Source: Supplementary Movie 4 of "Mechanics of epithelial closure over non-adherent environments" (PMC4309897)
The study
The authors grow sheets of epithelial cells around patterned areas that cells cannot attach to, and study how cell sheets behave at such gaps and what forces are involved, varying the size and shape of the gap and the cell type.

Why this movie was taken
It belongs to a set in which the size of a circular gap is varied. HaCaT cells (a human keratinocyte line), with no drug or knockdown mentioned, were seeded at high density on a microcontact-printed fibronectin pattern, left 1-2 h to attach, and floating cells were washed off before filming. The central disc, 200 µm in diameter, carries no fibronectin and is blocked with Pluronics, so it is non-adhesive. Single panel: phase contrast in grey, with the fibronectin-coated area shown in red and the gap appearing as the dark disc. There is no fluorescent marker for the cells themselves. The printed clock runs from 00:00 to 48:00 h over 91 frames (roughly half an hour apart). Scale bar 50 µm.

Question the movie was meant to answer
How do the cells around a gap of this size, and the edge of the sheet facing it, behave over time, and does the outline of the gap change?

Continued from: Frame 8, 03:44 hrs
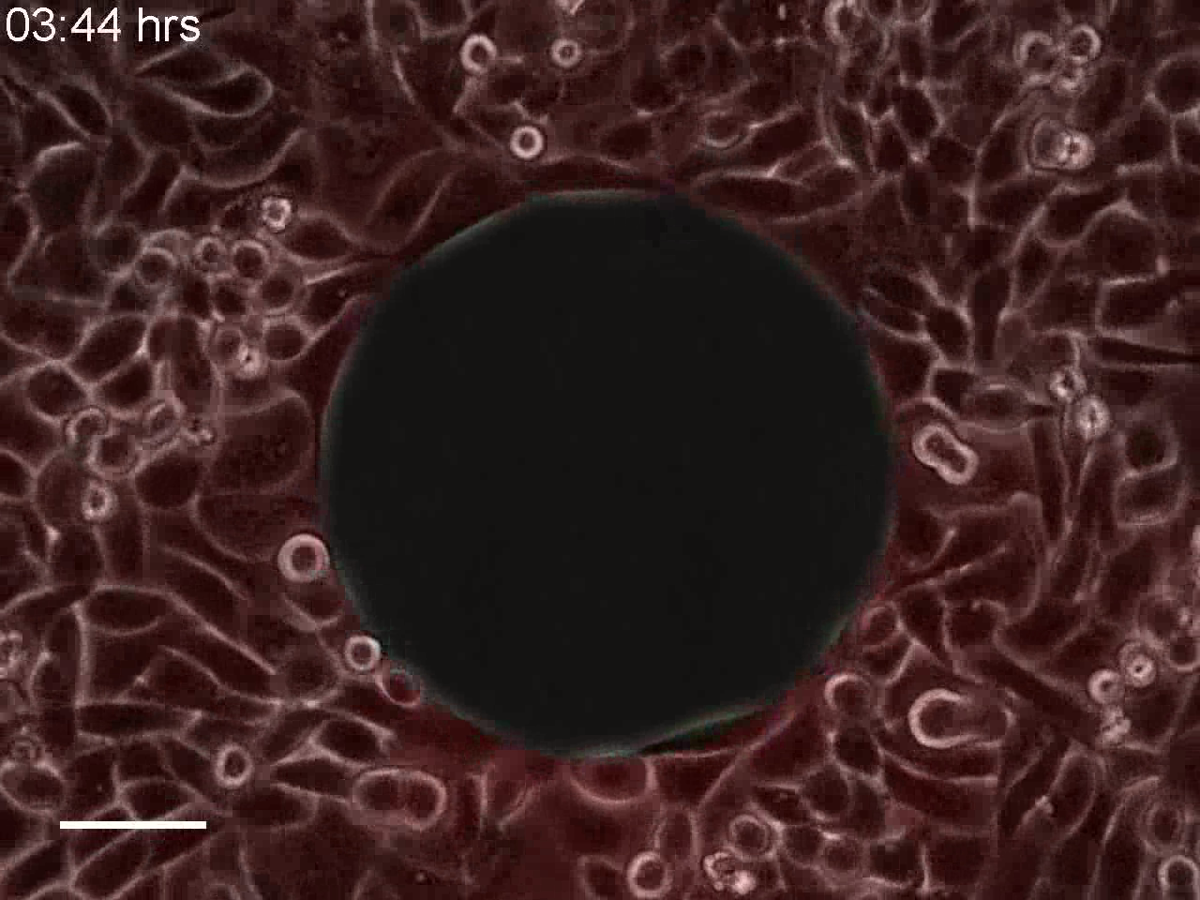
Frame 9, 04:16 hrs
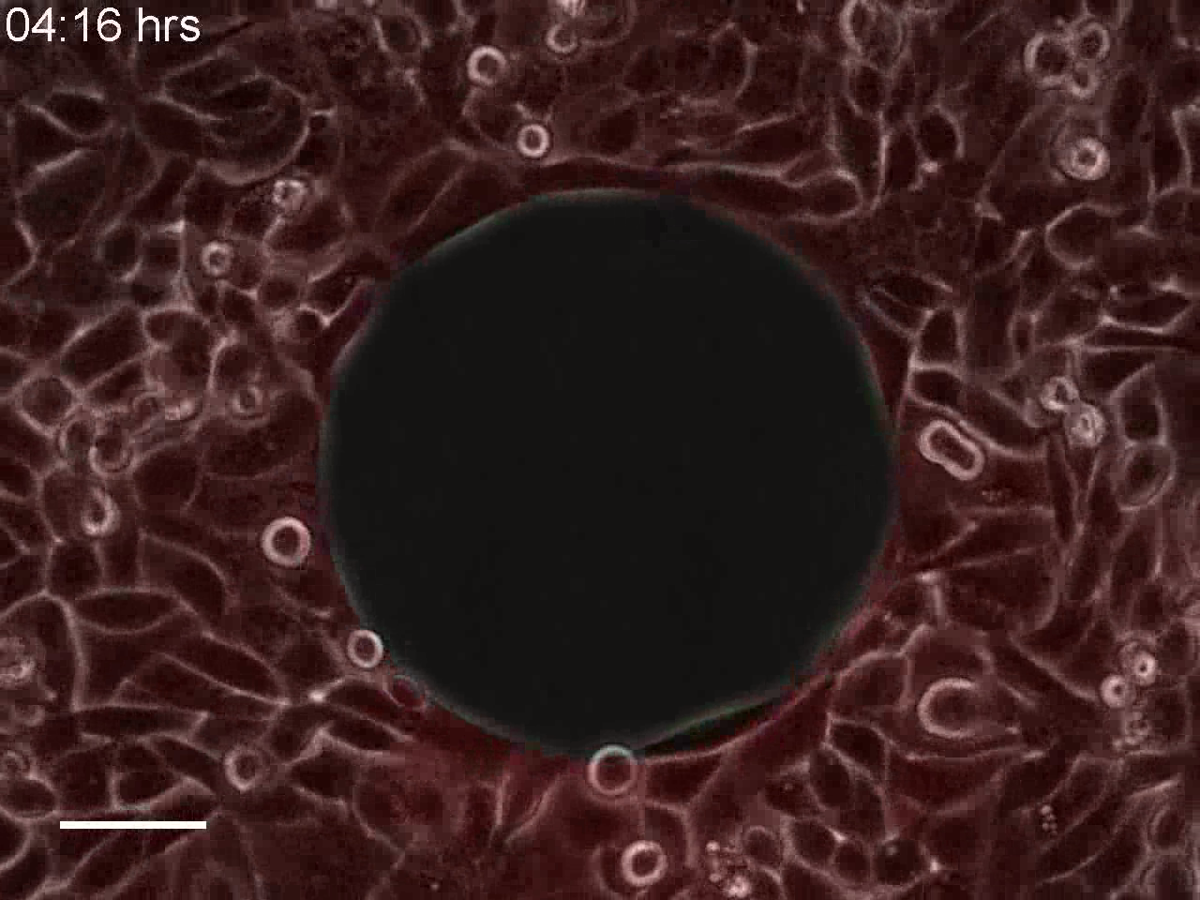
The keratinocyte sheet is absorbing its crowded left side. Next to the gap there, most of a cluster of small rounded cells has given way in half an hour to low polygons with sharp shared borders, while a few stay bright. The pair below left of the gap has likewise flattened, and one near the lower right rim keeps only a bright, C-shaped outline, probably as integrin-driven spreading and cadherin contacts extend together.

One cell goes the other way. At the bottom rim, a bright round cell now straddles the edge where a low, cup-shaped cell lay. Mitotic rounding is plausible, but detachment or a loose cell arriving would look the same. The round cell at the lower left has moved another 8 µm or so from the disc without spreading, which still fits passive carriage or pulling.

Beside the bottom straddler, the suspended margin at the lower right has reached about 7 µm inside the fibronectin boundary, a taut chord over a dark sliver. It keeps lengthening its reach without any lamellipodium, so a stretched or contracting edge fits better than crawling. At the upper left the edge looks slightly straighter, but by no more than about 2 µm. Elsewhere the gap is still circular.

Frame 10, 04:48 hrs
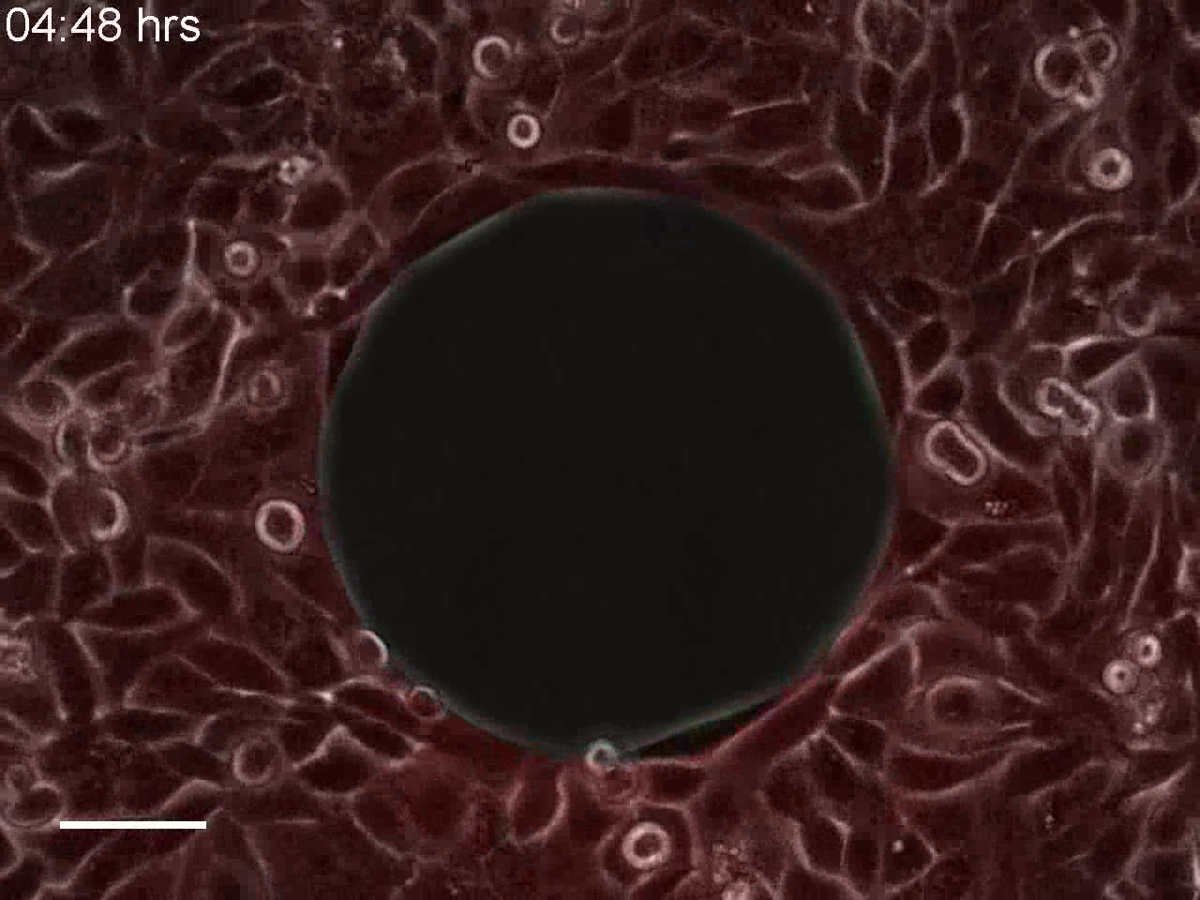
The keratinocytes hold a thin margin over the gap at the lower right while reshaping behind the rim elsewhere. The lower right edge still spans roughly 60 µm of rim as a taut chord, about 7 µm inside the printed circle, over a dark sliver that lacks fibronectin. Having stopped gaining, it may be balanced between tension along the edge and the pull of anchored cells behind it, though neither force is seen.

At the upper left, a cell border has become a straight line with a narrow dark wedge between it and the disc. The wedge carries fibronectin and the sheet's outer edge beside it has moved less than about 2 µm, so this is a change inside the sheet, probably a thin flat cell or a cell reshaping, and not a withdrawal from the gap.

At the lower left rim, the round cell has lost its halo on the matrix side and keeps only a crescent facing the disc, consistent with one-sided spreading. The bottom straddler has given way to a smaller bright body beside a low outline; spreading, division or blebbing all remain possible. Behind the left rim, polygons keep exchanging shape.

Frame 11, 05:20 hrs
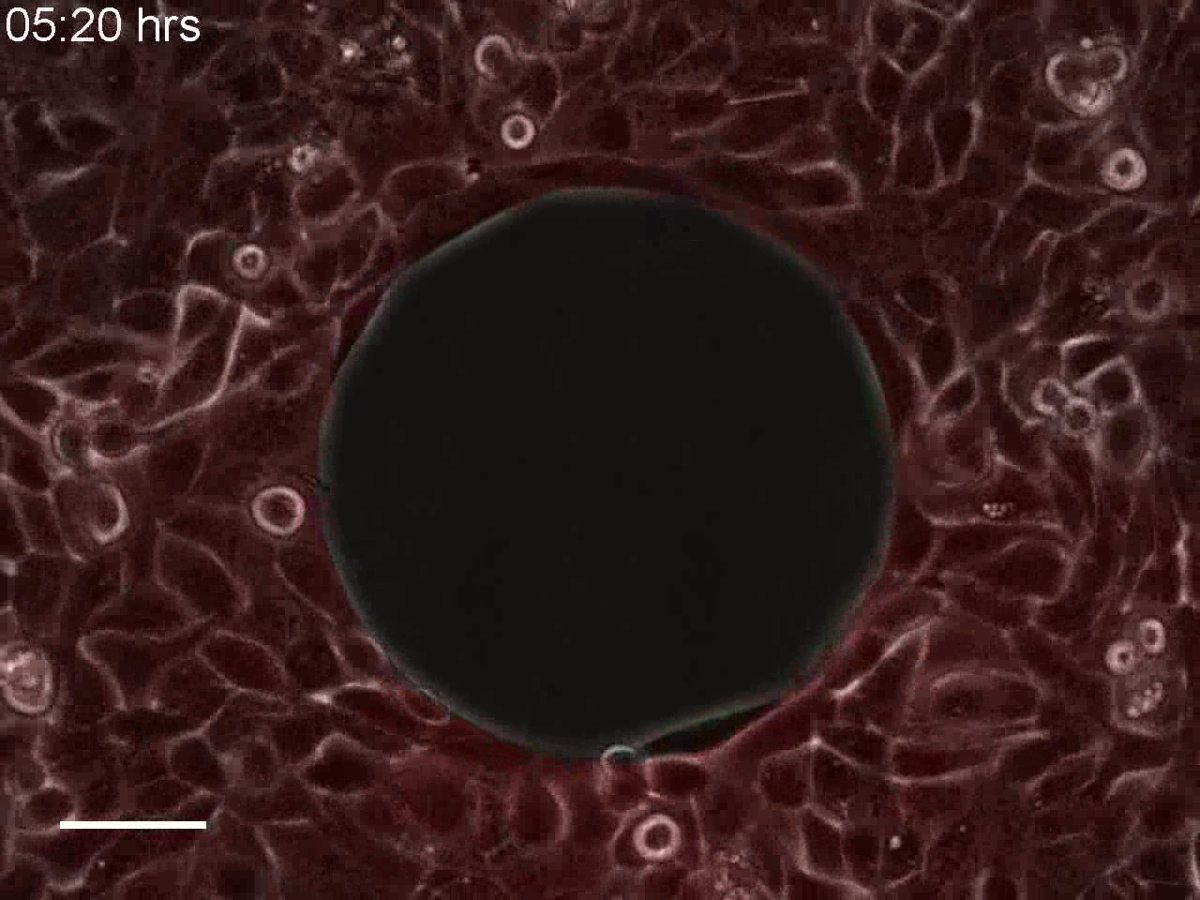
The keratinocyte sheet is taking in its last rounded neighbours at the gap, again only where there is fibronectin. The bright pair beside the right rim, rounded since early on, has given way to low, sharply bordered shapes. My idea that it was simply riding on a spread cell now looks incomplete: at least part of it probably gained matrix or junctional contact and spread. At the lower left rim, the cell with the one-sided crescent has lost its halo and lies flat along the edge, supporting spreading from its matrix side. A round cell left of the gap has flattened too, while its brighter neighbour has moved only about 5 µm and stays round.

Farther right, the two partners of a rounded pair, present for hours, show separate outlines again after sharing a capsule-shaped contour half an hour ago. Because both were there before, changing contact between two attached cells fits better than a cell dividing. At the bottom rim, a rounded cap overhangs the disc slightly, without a spread front.

The lower right chord is now at its deepest, almost 8 µm inside the boundary, so a spread margin can hold itself over the non-adhesive disc for at least two hours. It spans only about a sixth of the rim; elsewhere the edge stays at the fibronectin limit.

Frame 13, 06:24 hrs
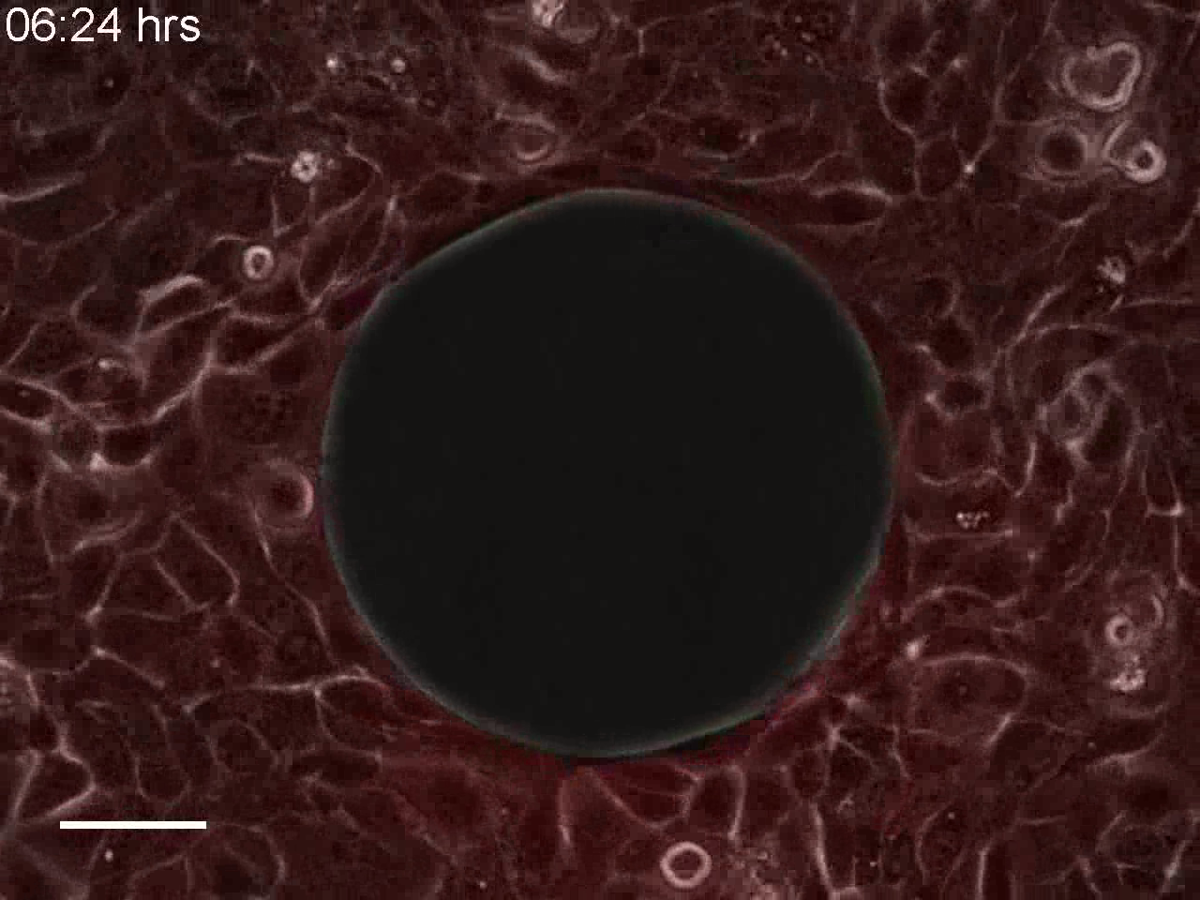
The keratinocytes at the lower right rim have given up most of a thin overhang and drawn back almost to their fibronectin boundary. An hour ago their margin ran as a straight chord nearly 8 µm inside the printed circle; by now about 3 µm remain, and the dark sliver behind it has progressively shortened and thinned as the edge moved outward. The straight edge suggests tension between anchored ends, and its gradual withdrawal, over an hour, fits adherent cells behind it pulling more strongly or an end anchor shifting. The rounded cap at the bottom has also disappeared.

At the upper left, by contrast, the edge has flattened slightly, to about 4 µm inside the boundary, perhaps another stretch under tension.

Behind the rim, spreading continues. The round cell left of the gap keeps only a disc-facing crescent, probably flattening from its matrix side, and the touching pair farther right has lowered into the sheet. The gap is nearly circular again, without net closure.

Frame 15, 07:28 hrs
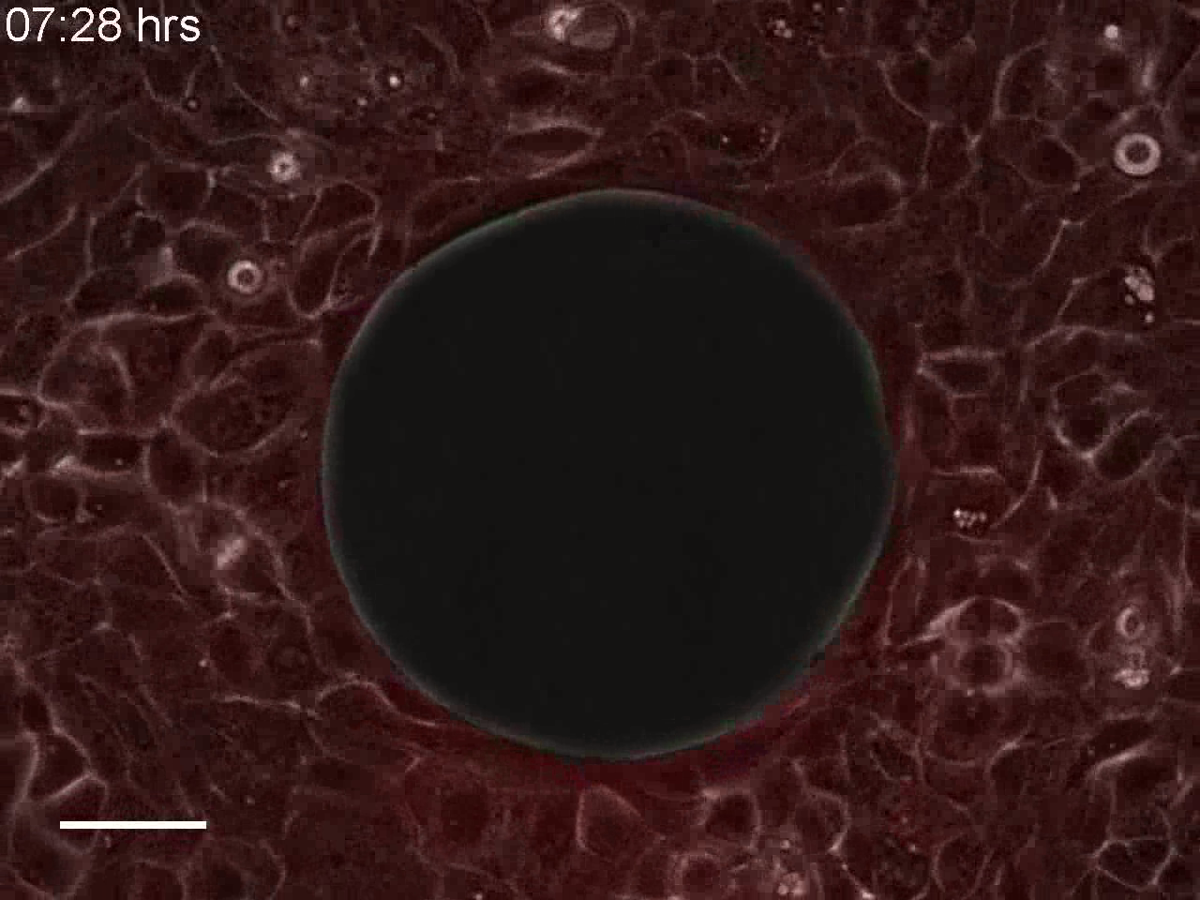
The keratinocytes are completing the switch from rounded settlers to spread sheet members, and the gap edge gains little from it. Left of the gap, the cell that kept only a disc-facing crescent lost it within half an hour, supporting one-sided spreading from fibronectin. Its neighbour now shows a clear oval border around a granular centre, and bright rounded cells above right of and below the gap have also lowered, though one ring above right stays bright, probably through integrin-driven spreading as cadherin contacts grow.

Beyond the lower right rim, one broad, flat cell has been replaced by two rounded cells meeting along a straight border. Division is likely, because they arose where a spread cell lay, but no rounded mother was caught and reshaping neighbours could look similar.

The small round cell at the upper left remains bright and has moved about 7 µm from the disc without spreading, probably loose and carried on the layer. The rest of the lower right overhang has gone, and the upper left edge keeps a shallow flattening of 4-5 µm. The gap is otherwise circular, so tighter packing has not yet pushed tissue across it.

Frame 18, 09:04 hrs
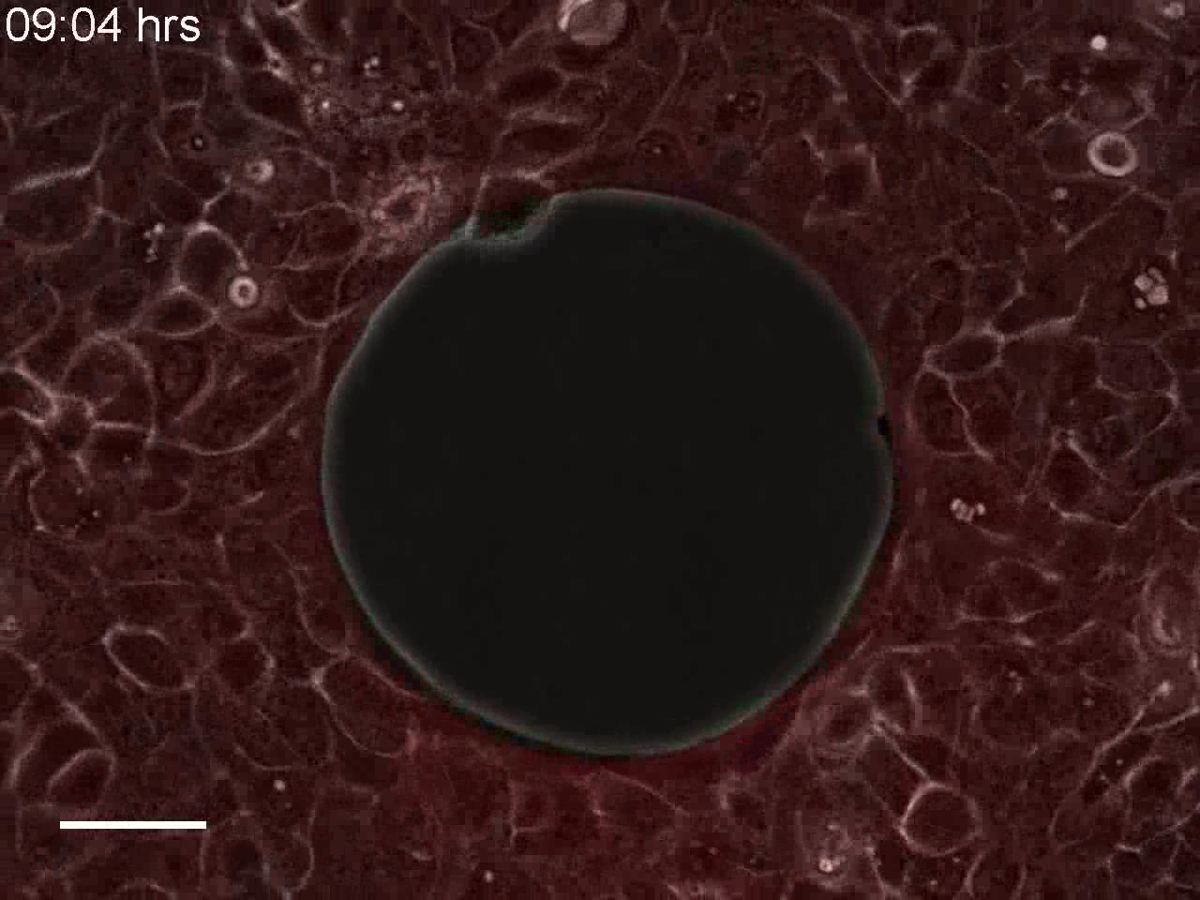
Keratinocytes at the upper left rim have pushed a rounded lobe out over the non-adhesive disc, the clearest excursion in several hours. The rim there was still smooth half an hour ago; the lobe is about 30 µm wide and reaches roughly 8-10 µm inward. Its blunt, convex outline and lack of a thin spread front suggest a cell body bulging out under crowding or cortical contraction, held from its matrix side, rather than crawling. Just beside it, a granular, bright-centred cell appeared shortly before the lobe. It may be dying or being extruded, which could displace neighbours, but the link is only proximity.

A small dark notch at the right rim could lie beneath a thin suspended margin, while the lower left edge seems a few micrometres farther in, with a dark strip behind it that lacks fibronectin.

The rounded pair beyond the lower right rim flattened into the layer within an hour, fitting post-division respreading without proving it. The gap is locally indented, but not yet closing as a whole.

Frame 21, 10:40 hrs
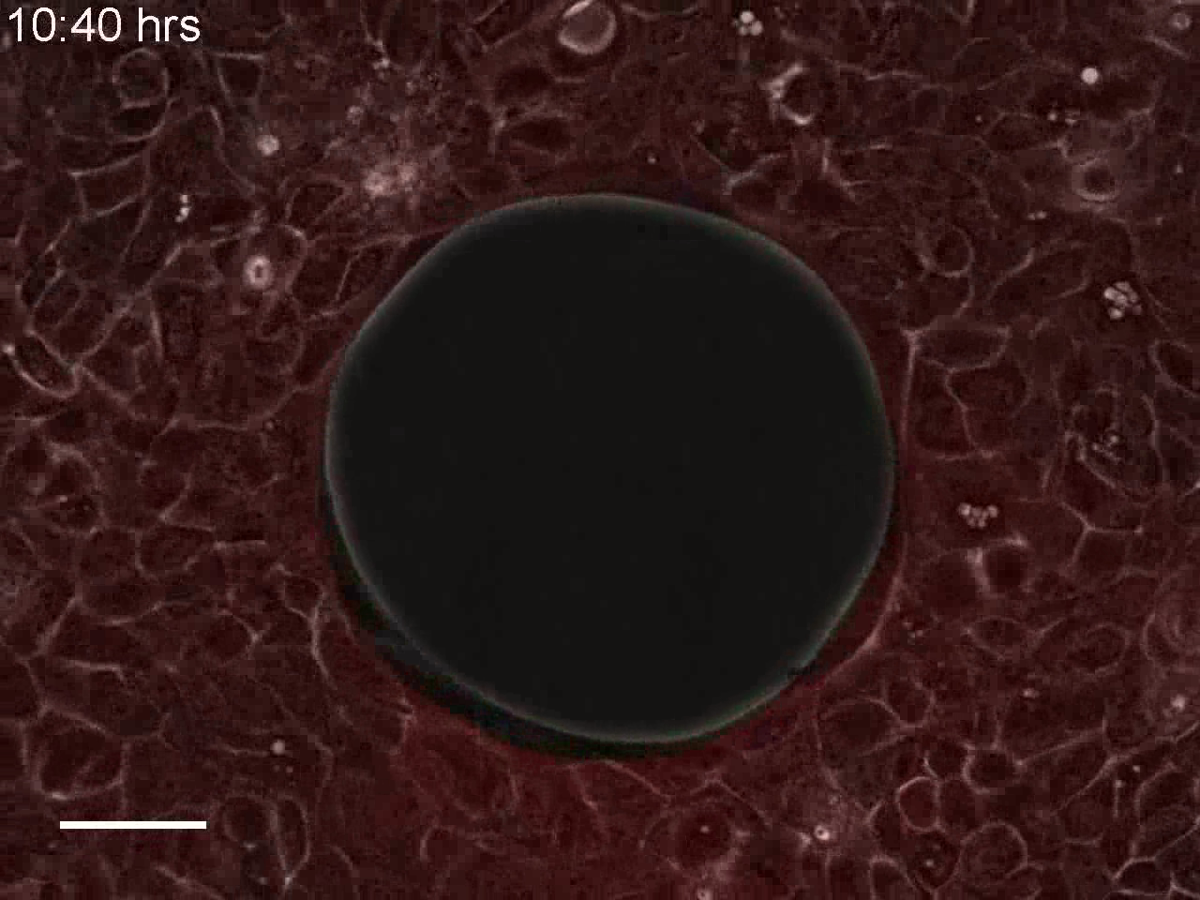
The keratinocytes along the lower left and bottom rim are now carrying a continuous stretch of edge over the non-adhesive disc, a far broader advance than the earlier lower right chord. The dark strip lacking fibronectin behind that edge widens frame by frame, from a sliver to roughly 10 µm at the lower left, and now extends along the bottom, so the edge is gaining 3-4 µm an hour. The leading margin stays a smooth arc without lamellipodia. In other epithelia, crawling leaves a rough edge and a contracting cable a smooth one [PMC4510701], so a suspended margin drawn inward by tension along the edge fits better than crawling. Crowding from behind could contribute, and actomyosin is not labelled here.

The upper left lobe had gone within half an hour, leaving a smooth, slightly flattened rim, so it was a transient bulge. The granular cell beside it has collapsed into a bright, fragmented clump, strengthening the case for death or extrusion. The right rim notch has also vanished, while long cell borders now run parallel to that rim, perhaps reflecting tangential tension. The gap has narrowed on one side only.

